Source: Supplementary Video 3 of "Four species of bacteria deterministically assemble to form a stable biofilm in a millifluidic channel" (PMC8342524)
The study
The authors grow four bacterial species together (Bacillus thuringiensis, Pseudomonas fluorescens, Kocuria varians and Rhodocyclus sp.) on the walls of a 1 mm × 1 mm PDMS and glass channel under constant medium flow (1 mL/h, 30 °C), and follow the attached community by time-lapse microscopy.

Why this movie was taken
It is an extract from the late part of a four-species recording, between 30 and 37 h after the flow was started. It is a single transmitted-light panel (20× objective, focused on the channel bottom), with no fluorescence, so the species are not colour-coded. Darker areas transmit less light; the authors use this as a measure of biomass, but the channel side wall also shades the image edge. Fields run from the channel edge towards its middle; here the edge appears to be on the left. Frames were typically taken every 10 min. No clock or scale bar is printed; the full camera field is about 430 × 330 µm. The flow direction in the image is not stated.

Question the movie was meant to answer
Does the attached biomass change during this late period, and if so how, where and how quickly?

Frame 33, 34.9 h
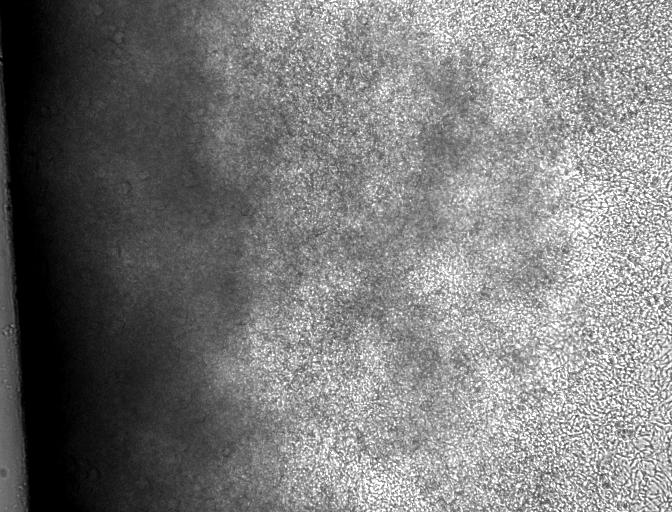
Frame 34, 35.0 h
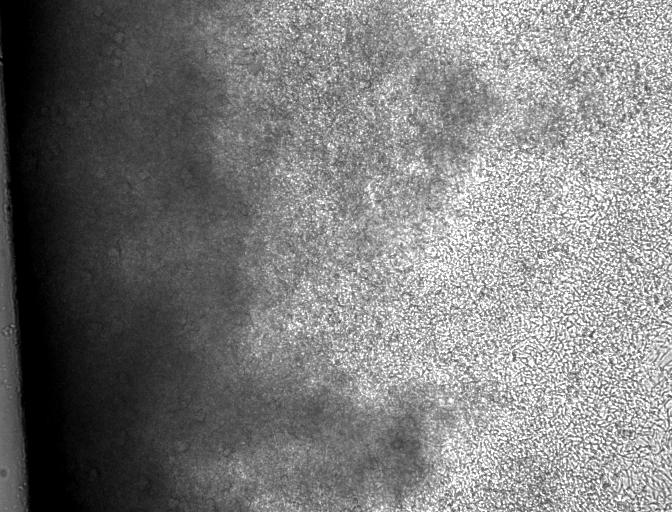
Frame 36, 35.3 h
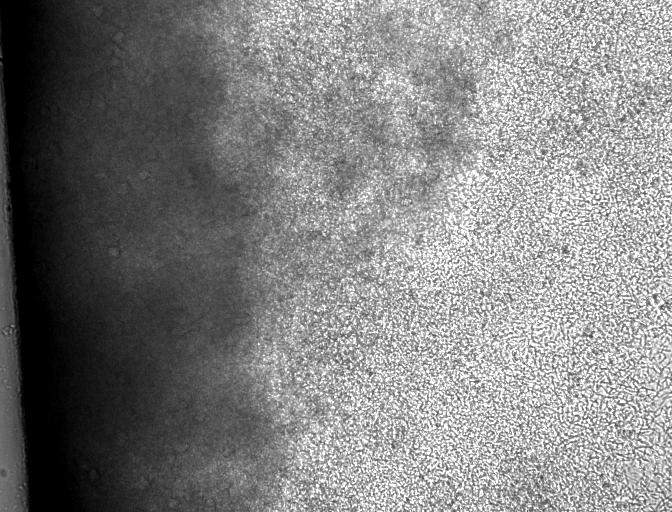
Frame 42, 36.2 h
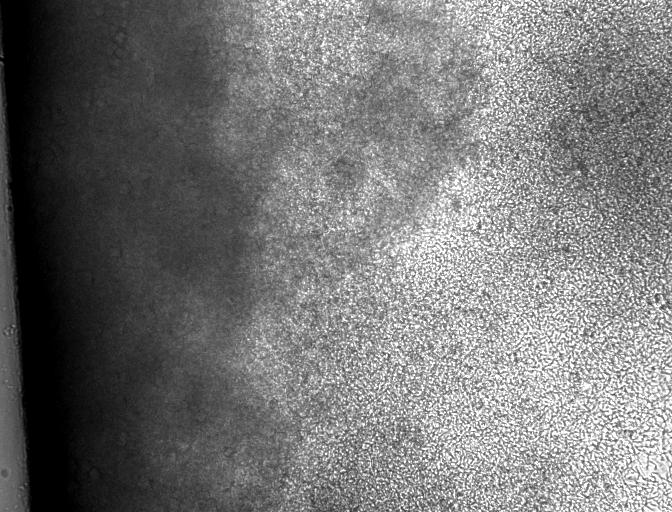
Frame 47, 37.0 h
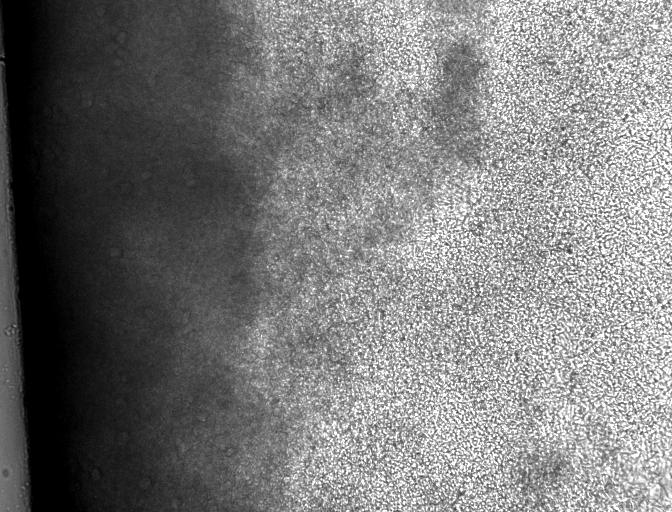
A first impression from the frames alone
Overhead biomass appears to creep along the channel thousands of times slower than the medium. Seen: a diffuse shade is at the lower margin at 35.5 h, along the far margin at 35.8-36.1 h, near the upper end at 36.2-36.4 h and nearly gone at 36.5 h. If this is one object, it covers roughly 300 µm in just under an hour, about 5 µm/min, against a mean flow near 0.3 mm/s. Floor cells stay resolved beneath it. Inference: it is neither freely suspended nor rigidly anchored. It may roll, slide or stretch viscoelastically along the ceiling or another wall. My notes called this swaying, but the ordered positions fit one-way creep better.

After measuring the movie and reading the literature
Loose biofilm masses creep slowly along flowing channel
In one recording, two out-of-focus patches of biofilm crossed the view in the same direction at a few micrometres per minute, thousands of times slower than the liquid, while the cells on the floor beneath them stayed put.

First the limits. The slow passage was sought in a second four-species recording and not found: 0 of 4 multi-frame shade periods in Video 1 is a clean one-way passage, and one spreads the opposite way. Height, cause and flow direction cannot be tested in this movie.

What remains is confined to one recording. The authors attribute late noise to flocs that break off upstream. A free floc at the mean speed of 0.28 mm/s would cross the field in about a second and be seen once; such visitors exist (main frames 16 and 34). Two shades in the right part of the field last longer, and both move upward (2 of 2).

The shade of frames 37-44 passes from the lower margin to the upper end in ordered positions and is gone by frame 45. The floor cells below keep contrast and position, so focus and drift do not explain it. Net speed is about 4 µm/min; the trailing edge later retreats at 8-9 µm/min. It is not a simple steady glide. Frame 39 has a second lobe, patch matching runs backward between frames 38 and 39, the trailing edge steps back between 40 and 41, and the object is cut by the right margin. One mass is likely, not proven; a flap held outside the field is a serious rival.

Frames 27-32, not listed by the first reader, are cleaner. A fainter shade moves up in every step (6 of 6 in each of two strips), with an edge speed of 2-3 µm/min and r2 up to 0.999, and darkens as it goes, unlike fading. Patch matching gives a slower 1.0-2.6 µm/min, partly because static texture lies in the window.

If the movie follows Fig. 1b, upward is downstream (inference). That the material is held back by adhesion or cohesion is also inference. Fig. 5 places Pf on the ceiling, whereas an overhead mass in Video 2 matched Bt better, so the species is open.

The paper mentions passing flocs and front advance, but Figs 1-3 average over the field, Fig. 6 kymographs run across the channel, and Fig. 7 covers early hours. Creep of soft biofilm under flow is known in streamers and models. This is a modest, single-recording case of a known kind. Images every 10-30 s at several heights would decide it.

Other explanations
1) Several unrelated fast flocs seen in order: a free floc at 0.28 mm/s crosses the field in about 1 s, and one-frame visitors exist (main frames 16, 34; Video 1 frames 188, 194, 209, 211). Eight consecutive ordered frames oppose it; the frame-39 lobe, the backward match 38-39 and fragmentation in the inner strip favour it in part. 0.15 late, 0.03 early.
2) Tethered flap or streamer anchored beyond the right margin, swinging or lengthening before release: fits stop-and-go, the backward steps and the cut-off at the margin; opposed by net passage and no return in 45-47 (only 3 frames, then the movie ends). 0.25 late, 0.10 early.
3) Fading or erosion mistaken for movement: simulated fading has rank-1 = 1 and a fixed half-maximum edge; main events 0.63 and 0.88 with moving edges. The early 0.88 is nearer to fading than the late, but its OD rises. Below 0.05. It does explain Video 1 frames 171-175 (0.997).
4) Focus, stage or lamp artefact: below 0.02.
5) Growth front: the field clears behind the shade. Below 0.05.

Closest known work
Nearest opened: PMC4997318 (passages): floc-derived streamers in creeping flow show slow creep-type deformation, then necking and failure. Same: soft bacterial mass yielding slowly under steady flow. Differs: filaments on micropillars, tracked with beads. Left as new: slow one-way passage of broad masses in an open millifluidic channel of four species, 2 events in one recording.
PMC8352988 (opened, passages): simulated shear-driven migration of a viscoelastic biofilm. PMC4895183 (opened, passages): P. putida threads flowing downstream in tubes. PMC5389662 (opened, passages): same type of millifluidic setup with E. coli; no creep or rolling in passages found. PMC4538384 and PMC11735801: search abstracts only. PMC4237988 (streamers as highly viscous liquid jets): cited in PMC4997318, not available to open. From memory only, not retrieved: rolling S. aureus clusters (Rupp and colleagues 2005) and migrating ripples; these would make slow downstream migration well established.

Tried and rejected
Video 1 frames 171-176 looked like a repeat in a kymograph but is fading (rank-1 0.997, half-maximum edge fixed). Other Video 1 periods: frames 154-175 drift upward overall while OD and shape change (14 up, 7 down steps in one strip) - ambiguous; frames 187-198 are flocs plus a lower-margin growth (7 up, 4 down); frames 216-222 spread downward from the upper margin (net +76 and +12 px), the opposite direction; frames 141-153 drift slightly with rank-1 0.98, i.e. growth. None counted. 
A mid-field shade in main frames 22-26 also moves up (centroid 374 to 171 px) but may be the rim of the dark wall mass, so not counted. A feature low in the middle in frames 42-44 was seen, not measured. 
In Video 2 an overhead dark mass (frames 157-171) follows the Bt channel (r 0.68-0.81) more than Pf (0.13-0.69), but display drift (wall stripe G 59 to 72) and a different field stop any transfer to this shade. Video 5 kymographs showed no clear drift by eye; Video 6 darkens to black.

